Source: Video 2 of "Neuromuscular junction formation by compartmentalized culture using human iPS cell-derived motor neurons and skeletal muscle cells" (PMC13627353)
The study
The authors differentiate motor neurons and skeletal muscle cells from the human iPS cell line 454E2 (muscle by doxycycline-induced MYOD1) and culture them together in a Campenot chamber. Motor neuron cell bodies sit in a central slit; axons can grow along scratched tracks under a grease barrier into side compartments holding the muscle cells.

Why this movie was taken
It is part of the functional test of the co-culture. Muscle cells are loaded with Fluo-4 AM (green, brighter when intracellular calcium rises) and filmed by fluorescence time-lapse. In the stated schedule, 50 mM KCl is added to the slit at 30 s to stimulate the neurons, and the muscle cells are stimulated directly at 150 s. Single panel, 360 frames; no clock or scale bar is visible in the supplied frames, and the frame interval is not stated.

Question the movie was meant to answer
Does calcium fluorescence in the muscle cells change during the recording, and if so, in which cells and when?

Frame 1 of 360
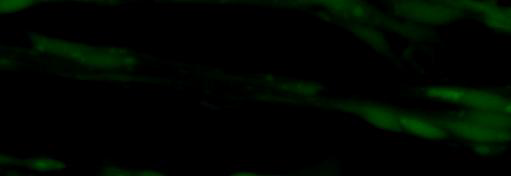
These muscle cells, made from human iPS cells by switching on MYOD1, are at rest before any stimulus in the stated schedule. They are long, tapered and lie roughly parallel, some end to end or in bundles, as expected of differentiating myocytes or young myotubes; the frame cannot show whether they have fused. Motor neuron cell bodies sit in the separate slit, and any axons reaching these cells are unlabelled, so innervation cannot be judged here.

In a working neuromuscular junction, depolarised axon terminals release acetylcholine, which opens nicotinic receptors on the muscle. The resulting depolarisation is sensed by Cav1.1, which triggers ryanodine receptors to release calcium from the sarcoplasmic reticulum. KCl in the slit tests that whole chain, provided it does not leak past the grease barrier; the later direct stimulus bypasses the nerve and tests whether the muscle itself can respond.

Fluo-4 is dim but detectable in most cells, consistent with low resting cytosolic calcium. The cells at one end of the central strand are brighter than the broad cell in the close-up, but Fluo-4 is not ratiometric, so dye loading or cell thickness could explain this. Each cell's own baseline is therefore the reference for later change.

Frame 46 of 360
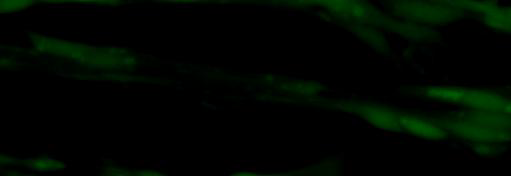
Most muscle cells hold their resting calcium level: Fluo-4 in the tapered end cell, the strand and the lens-shaped cell stays within a few percent of each cell's own baseline. Resting muscle keeps cytosolic calcium low by pumping it into the sarcoplasmic reticulum with SERCA and out across the plasma membrane, so a flat signal fits cells that are not being excited.

A few cells are not flat. From about frame 30, one cell of the upper cluster brightens slowly along its arm and around its round spots, by roughly a quarter to a half, and a very faint wedge-shaped cell at the field edge beyond the strand begins to emerge. The brightest bundle cells gain a few percent. The culture does not move, so these look like slow, cell-specific rises in calcium, well above the frame-to-frame flicker. In human stem-cell-derived cultures, myotubes can fire spontaneously (PMC4672046), which is one possible source. No wave passes and no cell visibly shortens.

Because the frame interval is unknown, this stretch may or may not include the KCl addition to the slit, so it cannot yet count for or against nerve-to-muscle transmission.

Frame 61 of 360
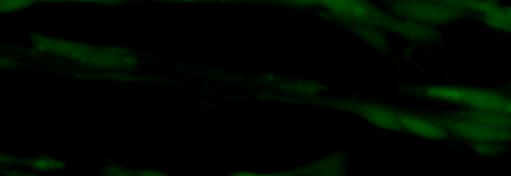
At least two muscle cells are probably raising their cytosolic calcium while the strand stays at rest. In the broad, wedge-shaped cell cut off by the field edge, Fluo-4 roughly doubles between frames 46 and 61, and its pointed corner becomes clear. The upper-cluster cell that began brightening earlier keeps climbing along its arm and round spots, and the brightest bundle cells gain slightly. The tapered end cell and the strand keep their baselines, so a general change in illumination is unlikely.

A slow, sustained rise is unlike a single twitch transient, which in skeletal muscle usually lasts a fraction of a second. It would fit prolonged depolarisation or slow calcium entry outpacing SERCA. Nerve input to these cells is possible, but so is spontaneous activity; KCl leaking past the barrier would probably affect many cells together. The culture stays still over this interval, so the wedge cell brightens in place, and movement into view does not explain it, although a local change of focus could add to it. The timing relative to KCl remains unknown.

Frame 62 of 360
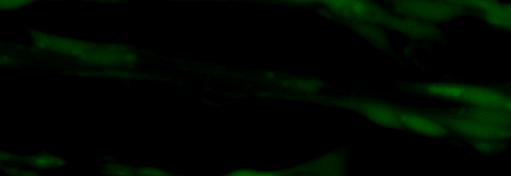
The muscle cells stay close to the calcium level they had one frame earlier while the whole culture shifts together in a single frame. Cells in the central strand, in the bright bundle and near both field edges are displaced the same way by a similar small amount, and cells lying along the upper edge partly leave view. Contraction would shorten individual cells or pull neighbours toward each other, so this is probably mechanical, such as the dish being nudged or solution being added. The jolt brings no visible immediate calcium response.

The shift carries a little more of the wedge-shaped cell into view, but this cell had already brightened while the culture was still, so the jolt does not explain its earlier rise. If frames were 0.5 s apart, the jolt would fall near the scheduled KCl addition at 30 s, but that is a guess. On that timing the wedge and upper-cluster cells began rising about 15 s before KCl, which favours spontaneous activity in them. One frame is too short to judge transmission.

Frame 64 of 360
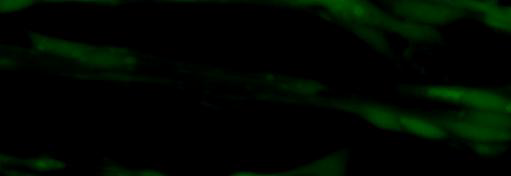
Two muscle cells carry on with the calcium rise they began before the jolt, and the others still show no response. Over these two frames the whole culture slides back against the direction of the previous jolt, in two steps, to almost where it began. The strand, the bright bundle and the cells at both field edges move together, so cells along the upper edge come back into view.

A displacement that reverses as one block, with cell shapes and spacing preserved, fits a dish or stage recoiling after a disturbance, and argues against contraction. Shortening myotubes would change length or pull on their neighbours.

Fluo-4 in the wedge-shaped cell gains a little with each frame, and the round spots of the upper-cluster cell are also slightly brighter than before the jolt. Both continue at about their earlier pace, so the disturbance has not visibly started or stopped them. The tapered end cell and the bright bundle are back at their levels from before the jolt. If the disturbance was the KCl addition, which remains a guess, any nerve-evoked response has yet to appear.

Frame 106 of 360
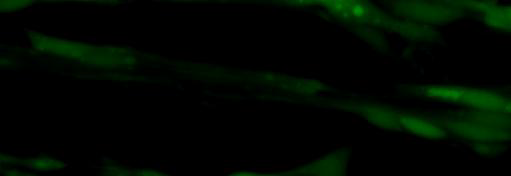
The tapered muscle cell at the far end of the strand now raises its calcium, having been flat until the jolt. Fluo-4 in its thinner arm starts climbing within a few frames of the jolt, is about 40% higher by frame 83, then falls part of the way back. The dim strand running on from it brightens more slowly. If the jolt was the KCl addition, this is the first rise here that begins afterwards, as nerve input would require. A climb over about 15 frames with no visible shortening is not a twitch, and KCl leakage, mechanical disturbance or a small change of focus could also start it.

The cells that were already rising reach their maximum: the wedge-shaped cell and the arm of the upper-cluster cell peak near frame 79, and that cell's round spots near frame 90, before all decline slowly. The spots keep fixed positions and outshine the cytoplasm, so part of their signal is probably Fluo-4 held in organelles, but the cell as a whole rose with them. The brightest bundle cell also gains about a quarter. The lens-shaped cell and the broad bundle cells stay near baseline, so the response is confined to some cells.

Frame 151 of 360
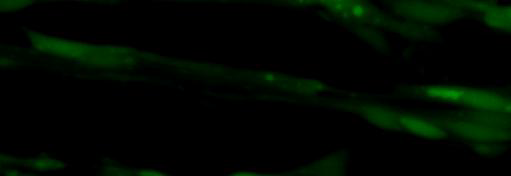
The tapered muscle cell at the far end of the central strand raises its calcium a second time. After a dip near frame 118, Fluo-4 in its arm climbs by about a quarter by frame 151. The strand leading to the mid-strand cell also reaches its highest level so far, near frame 127, and the brightest bundle cell gains almost a fifth. The thick, overlapping region of the tapered cell brightens much less, so it may belong to a second cell. No wave passes along the strand and neither cell visibly shortens. A small, sustained calcium rise, from weak depolarisation or slow entry outpacing SERCA and membrane extrusion, could produce this, but a nerve-evoked twitch transient would be far faster.

In the mid-strand cell a fixed spot brightens far more than its surroundings, which fits dye held in an organelle and perhaps some change of focus. Meanwhile the wedge-shaped cell and the upper-cluster cell fade. Each cell therefore follows its own course, which argues against one shared, synchronous response to KCl, though the cells could differ in innervation or excitability.

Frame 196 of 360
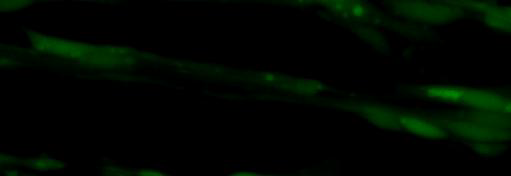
The wedge-shaped muscle cell probably returns to its resting calcium. Its Fluo-4, already declining slowly since about frame 80, drops steeply between frames 151 and 166 and is close to background by frame 196. It was almost as faint in the first frames, before its rise, so the loss can be a return to its own baseline, with SERCA and membrane pumps clearing calcium once entry or release stops. Dye leakage is not needed to explain it. A change of focus at that cell remains possible, since the cell is seen well only while bright.

The tapered end cell reaches its highest level so far near frame 160 and then begins to fall, and the brightest bundle cell turns down as well. The upper-cluster cell continues its long decline. The slow rises of the earlier part of the recording are therefore coming to an end in several cells, at different times. No wave or visible shortening appears, so there is still no synchronous response to either stimulus, whose timing remains unknown.

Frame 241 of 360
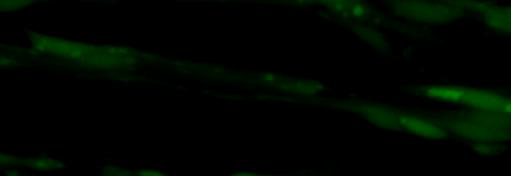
The muscle cells settle further, with no new calcium rise, wave or visible shortening. Fluo-4 drifts down in most of the cells that had risen earlier, including the tapered end cell, the strand, the brightest bundle cell and the upper-cluster cell, and the field as a whole is back to about its brightness at the start. In these cells the decline is best read as the slow end of their earlier rises, with SERCA and membrane pumps lowering cytosolic calcium.

Bleaching or dye export probably adds to it, because the lens-shaped cell, which never rose, also loses signal slowly. The broad bundle cell beside it and the thick part of the tapered cell hold nearly level, however, so dye loss of equal size in every cell does not fit. Small spots stand out more clearly as the cytoplasm around them dims.

The wedge-shaped cell stays as faint as it was at the start. Without a time base, this quiet stretch cannot be assigned to before or after the direct stimulus.

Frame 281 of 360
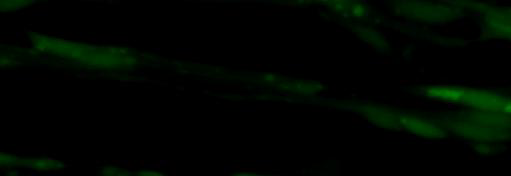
Two touching muscle cells may be starting a local calcium rise while the rest of the culture keeps settling. From about frame 265 a thin process below the upper cluster emerges where almost nothing was visible before, and from about frame 273 the neighbouring cell at the field edge gains a brighter margin. A calcium rise in these two is possible, and their gradual onset resembles the earlier rise of the wedge-shaped cell. A local change of focus could also bring such a thin process into view, so the cause is open.

Elsewhere Fluo-4 continues slowly down, in the tapered cell's arm, the mid-strand cell, the lens-shaped cell and its spindle-shaped neighbour at the start of the bright bundle. Opposite changes in neighbouring parts of the field make a general change in illumination unlikely.

The wedge-shaped cell regains a very faint outline by frame 281, close to the detection limit. No wave passes and no cell visibly shortens. Nothing here resembles the broad, rapid rise expected if direct stimulation depolarised excitable muscle, but its timing is still unknown.

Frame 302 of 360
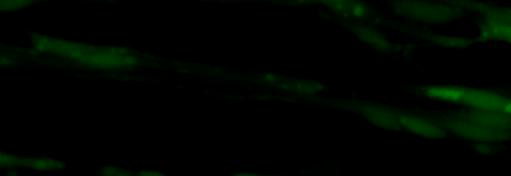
Two touching cells, the thin process below the upper cluster and its neighbour at the field edge, continue the local brightening of the previous stretch. Fluo-4 climbs in both to a shared maximum near frame 294, then slips back a little. A calcium rise shared by the pair is the simplest reading, because both cells turn over together. Common input could cause it, or, as a guess, gap junctions, which form between differentiating myoblasts and can pass calcium and IP3 (PMC5457768).

Focus remains an alternative. A fixed spot appears in each cell and the thin link between them becomes crisper, which also fits structures coming into focus.

The elongated cell of the upper cluster also brightens slightly from about frame 288. Most other cells fall: the tapered cell's arm, the strand, the mid-strand cell and the spindle-shaped cell at the start of the bright bundle dim by roughly a fifth. The wedge-shaped cell's faint outline does not strengthen, and no wave or visible shortening appears. Most of the culture is therefore at or below its starting level, with any new rise confined to a few cells.

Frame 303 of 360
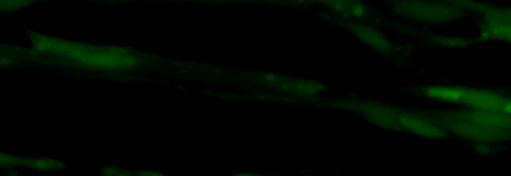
Several muscle cells raise their calcium together within one frame, the first abrupt change shared across the culture. Fluo-4 jumps by roughly a quarter to a half in the tapered end cell, its thick middle, the mid-strand cell, the elongated upper-cluster cell and a broad bundle cell, and about doubles in the dim strand. The brightest bundle cell, the lens-shaped cell and the cells at the lower edge change much less.

This comes 241 frames after the jolt. If the jolt was the KCl addition at 30 s and this is the direct stimulus at 150 s, the 120 s gap gives about 0.5 s per frame. The paper's companion recording of cell 1 jolts and steps up at the same frame numbers, which supports that reading. Depolarisation could then be releasing sarcoplasmic calcium or admitting it from outside. On that timing the wedge-shaped cell began brightening before KCl, and the tapered cell's first rise began a few seconds after it.

The cells stay in place, without a jolt or visible shortening, and gain light instead of redistributing it, so a change of focus is a weak explanation.

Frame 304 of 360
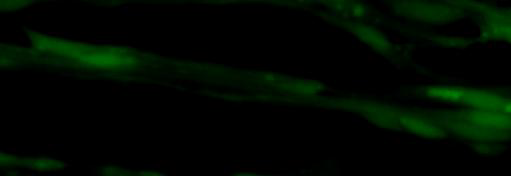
The muscle cells are in the steep rising phase of a shared calcium response. Fluo-4 in the thick middle of the tapered end cell is now nearly twice its level of two frames ago, the dim strand has more than tripled, and a broad cell of the bright bundle, already rising in the previous frame, has almost doubled. An oval region stands out in the bundle, perhaps a nucleus, since Fluo-4 also reports calcium there. Nearly nine tenths of the visible cell area is brighter than before the step and almost none is dimmer, which defocus would not produce.

If this is the direct stimulus, sustained depolarisation could be driving store release or calcium entry faster than SERCA clears it. The strand, the tapered cell and the mid-strand cell all complete about two thirds of their rise by this frame, so no front is seen travelling along the strand at this frame rate. The lens-shaped cell and the cells at the lower edge lag, at about a quarter of theirs, so excitability or arrival of the stimulus may differ. No cell visibly shortens.

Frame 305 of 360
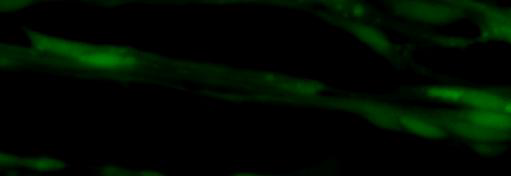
The calcium rise is now shared by nearly every muscle cell in view. Fluo-4 in the thick middle of the tapered end cell, which may contain a nucleus, is more than twice its level before the step, and the strand, the mid-strand cell, the elongated upper-cluster cell and the broad bundle cell all keep climbing. At the tentative 0.5 s per frame this has taken about 1 to 1.5 s, slower than a single twitch transient. Human iPS-derived muscle cells answer membrane depolarisation with calcium transients that rise sharply and decay over many seconds (PMC5756430), so calcium release or entry exceeding SERCA uptake fits well.

The lower-edge cells have caught up to about half of their rise, and even the brightest bundle cell, which started high, gains about a tenth. The lens-shaped cell is still slow. The faint outline of the wedge-shaped cell becomes slightly clearer, as expected if that cell is alive and holds some dye.

Fine projections become visible as their cells brighten. No cell visibly shortens or changes position.

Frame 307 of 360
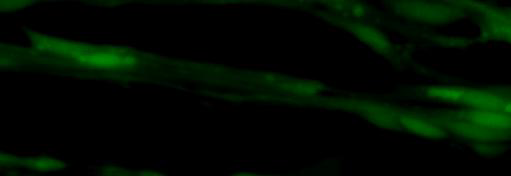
The fast muscle cells reach the top of their calcium rise while slower cells are still climbing. In the tapered end cell, the strand and the broad bundle cell, Fluo-4 gains little more and is close to its maximum, more than double the level before the step in the tapered cell's thick middle. In the lens-shaped cell, its spindle-shaped neighbour, the elongated upper-cluster cell and a cell at the field edge near the tapered end, the signal is still rising steadily. Release or entry is coming into balance with SERCA uptake and membrane extrusion in the first group but not yet in the second.

A maximum reached about 2 s after the step, at the tentative 0.5 s per frame, fits maintained depolarisation better than a twitch transient, which should already be falling. Differences in channel number, coupling of Cav1.1 to ryanodine receptors, or arrival of the added solution could set the fast and slow cells apart.

No wave passes from cell to cell. None visibly shortens, so the calcium rise has not produced detectable contraction so far.

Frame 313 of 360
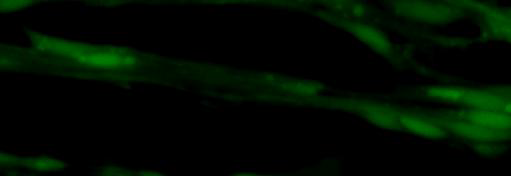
The muscle cells now divide into those past their calcium peak and those still rising. In the tapered end cell and the strand Fluo-4 peaks near frames 308 to 309 and is beginning to fall, and the cell next to the brightest bundle cell is also past its maximum. The lens-shaped cell, its spindle-shaped neighbour, the elongated upper-cluster cell and the cell at the field edge near the tapered end keep climbing. At the tentative 0.5 s per frame, about 5 s have passed since the step at frame 303. The falling cells are starting to pump calcium away faster than it arrives, through SERCA and membrane extrusion, while entry or release still wins in the slower ones.

Opposite changes in neighbouring cells argue against bleaching as the cause of the early fall. Small spots and the fine link from the upper cluster stand out a little more, so slow focus drift may add to the differences, but the cells keep their positions. The whole field remains about twice as bright as before the step. No wave or visible shortening appears.

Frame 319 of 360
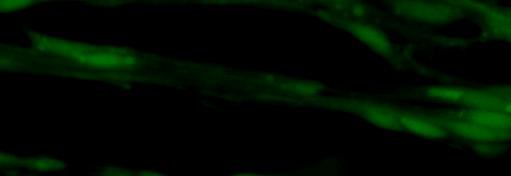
The tapered end cell clears calcium steadily. Its thick middle and arm have lost about three tenths of their rise by frame 319, and the dim strand beside it falls at the same pace, well above the flicker. At the tentative 0.5 s per frame, about 8 s have passed since the step at frame 303. SERCA and membrane extrusion are now outpacing release or entry there, perhaps as Cav1.1 or ryanodine receptors inactivate during maintained depolarisation.

The slower cells lag behind. The spindle-shaped cell at the start of the bright bundle and the elongated upper-cluster cell have just reached their maxima, about two to three times their level before the step, and the lens-shaped cell and the cell at the field edge near the tapered end are still rising. The brightest bundle cell has already lost the small gain it made.

A single cause such as bleaching or focus drift would not make one cell fall while its neighbour rises, so unequal calcium handling is the better reading, with drift a minor addition. No wave or visible shortening appears.

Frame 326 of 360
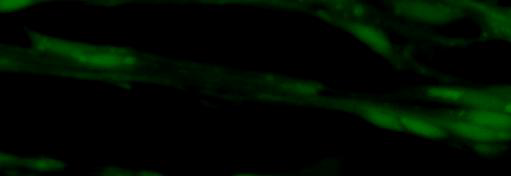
The tapered end cell has now lost about half of its calcium rise. Fluo-4 in its thick middle, its arm and the strand beside it falls smoothly together, and at the tentative 0.5 s per frame the half-way point comes about 9 to 10 s after the peak. In human iPS-derived muscle cells, depolarisation-evoked calcium decays with a time constant of about 9 s, with a much slower component added as the cells mature (PMC5756430), so a decay over many seconds is expected from SERCA and membrane extrusion working against a fading release or entry.

The broad bundle cell falls more slowly and keeps about three quarters of its rise. The lens-shaped cell is only now near its maximum, and the cell at the field edge near the tapered end is still climbing slightly. The brightest bundle cell and its neighbour are already at or below their level before the step.

Fine lines along the strand and the boundary between the two cells at the start of the bright bundle look a little crisper, so bleaching or focus drift may contribute to the fall. No wave or visible shortening appears.

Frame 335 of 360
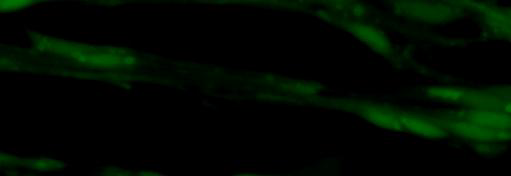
The tapered end cell and the dim strand beside it have now cleared about two thirds of their calcium rise, and the fall is slowing. At the tentative 0.5 s per frame, about 16 s have passed since the step at frame 303. A decay that is steep at first and then flattens fits SERCA and membrane extrusion removing less as cytosolic calcium approaches rest.

Other cells hold on to much more. The broad bundle cell keeps about two thirds of its rise, the elongated upper-cluster cell and the lower bundle cells more than four fifths, and the lens-shaped cell is only just past its peak. The cell at the field edge near the tapered end reaches its maximum about now. These cells share the same illumination, so their different speeds point to differences in calcium clearance or in how long release and entry last, more than to bleaching.

Spots at the end of the thick middle and between the two cells at the start of the bright bundle stand out more as the cytoplasm dims, so some focus drift is possible. No new rise begins, and no cell visibly shortens.

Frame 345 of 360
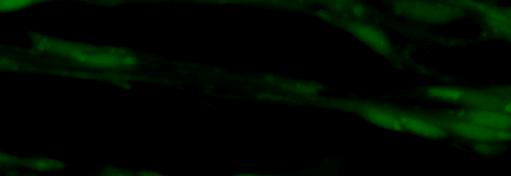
The muscle cells show no new calcium event, and almost all of them are now clearing calcium. The tapered end cell and the strand keep only about a fifth of their rise, and the slower cells have joined the decline: the lens-shaped cell, the spindle-shaped cell beside it and the elongated upper-cluster cell all fall while still well above their level before the step. At the tentative 0.5 s per frame, about 21 s have passed since the step at frame 303.

The brightest bundle cell and the touching pair below the upper cluster drop below their level before the step. All of these were already raised at that moment, so SERCA and membrane extrusion may be ending their older elevations as well. Bleaching could also lower the signal, and it cannot be separated in these cells.

The strand looks grainier and the boundary between the two cells at the start of the bundle is crisper, as diffuse cytosolic signal fades and perhaps as focus drifts. The wedge-shaped cell stays a very faint outline, and no wave or shortening appears.

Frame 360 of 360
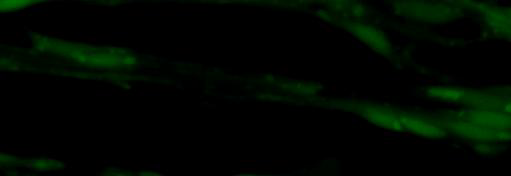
The muscle cells end the recording with no new calcium event and with the shared response largely over in the fast cells. The arm of the tapered end cell and the dim strand are back to within about a twentieth of their rise, and the thick middle keeps about a sixth. The slower cells are still elevated: the broad bundle cell keeps about two fifths of its rise, the elongated upper-cluster cell more than half, the lens-shaped cell about seven tenths and the cell at the field edge near the tapered end almost all. At the tentative 0.5 s per frame, about 28 s have passed since the step. SERCA and membrane pumps clearing calcium at different rates in different cells fits this spread better than bleaching or focus drift, which may still add a little.

The clearest response is therefore this abrupt, nearly field-wide rise and slow decay at the presumed direct stimulus, so the muscle cells can respond. After the presumed KCl addition only the tapered end cell and its strand began a new, slow rise, so nerve-to-muscle transmission is possible there but not demonstrated. No cell visibly shortened.

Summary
In working nerve-muscle contacts, axons release acetylcholine, muscle depolarises, and Cav1.1 and ryanodine receptors raise cytosolic calcium until SERCA and membrane pumps lower it. Fluo-4 reports that calcium here; axons are unlabelled.

Several cells changed slowly and separately through frame 302. A wedge-shaped cell and an upper-cluster cell began brightening near frame 30, peaked around frames 78 to 90 and faded. The culture jolted at frames 62 to 64. The tapered end cell, flat until then, rose about 40% by frame 83 and peaked near frame 160, with its strand. The brightest bundle cell rose too. By frame 241 the field was back to its starting level. Two touching cells brightened from about frame 265 to 294.

At frame 303 nearly all cells began to brighten together, and the field more than doubled by frame 310. The tapered cell peaked at frames 308 to 309 and lost half its rise in about 20 frames; other cells peaked later and stayed high. No cell visibly shortened.

If the jolt and step mark the two additions, frames are about 0.5 s apart, placing them near 31 and 151 s. This is inferred, but the companion recording of cell 1 jolts and steps at the same frames. Brightness is displayed, not calibrated.

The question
Yes, Fluo-4 changes clearly. The main change starts at frame 303 and involves nearly every cell: the tapered cell, its strand, the mid-strand, bundle and elongated upper-cluster cells; frame 302 against 310 shows it. Its abrupt rise, lack of displacement and decay over many seconds fit calcium release or entry on direct stimulation, if the inferred timing holds. Focus drift is at most a minor part.

After the presumed KCl addition near frame 62 no synchronous rise followed. The tapered end cell and its strand are the best candidates for nerve input, beginning within a few seconds, but the rise is slow, and leaked KCl or spontaneous activity could cause it. The wedge-shaped and upper-cluster cells began about 15 s too early to be triggered by KCl, though a later part could be. The movie shows responsive muscle but does not demonstrate nerve-to-muscle transmission.

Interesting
1. Some cells rose slowly before any presumed stimulus and returned to their starting level. Slow rises also precede the late step in companion recordings, so a baseline of spontaneous calcium activity is likely and a rise after KCl needs care. Confidence is high for the early brightening, moderate for calcium as its cause. Unstimulated recordings with a calcium-insensitive dye, with and without nicotinic blockade, would test it.

2. At the presumed direct stimulus, neighbours differed in speed: the tapered cell peaked in about 3 s and halved its rise in about 10 s, whereas the lens-shaped cell peaked after about 13 s and kept most of its rise. In iPS-derived muscle cells, a slow decay component appears with maturation (PMC5756430), so mixed maturity is one explanation; uneven arrival of the stimulus is another. Confidence is high for the difference, low for the cause. Ratiometric imaging followed by staining for myosin, Cav1.1, ryanodine receptors and SERCA in the same cells would help.

3. The large calcium rise produced no visible shortening. In iPS-derived muscle, depolarisation raises calcium days before cells contract, while myofibrils are still forming (PMC5756430), so immature sarcomeres are plausible; firm adhesion could also hold the cells. Confidence is high that no obvious shortening occurred, low for why. Ionomycin or caffeine with traction-force imaging and α-actinin staining could separate these.

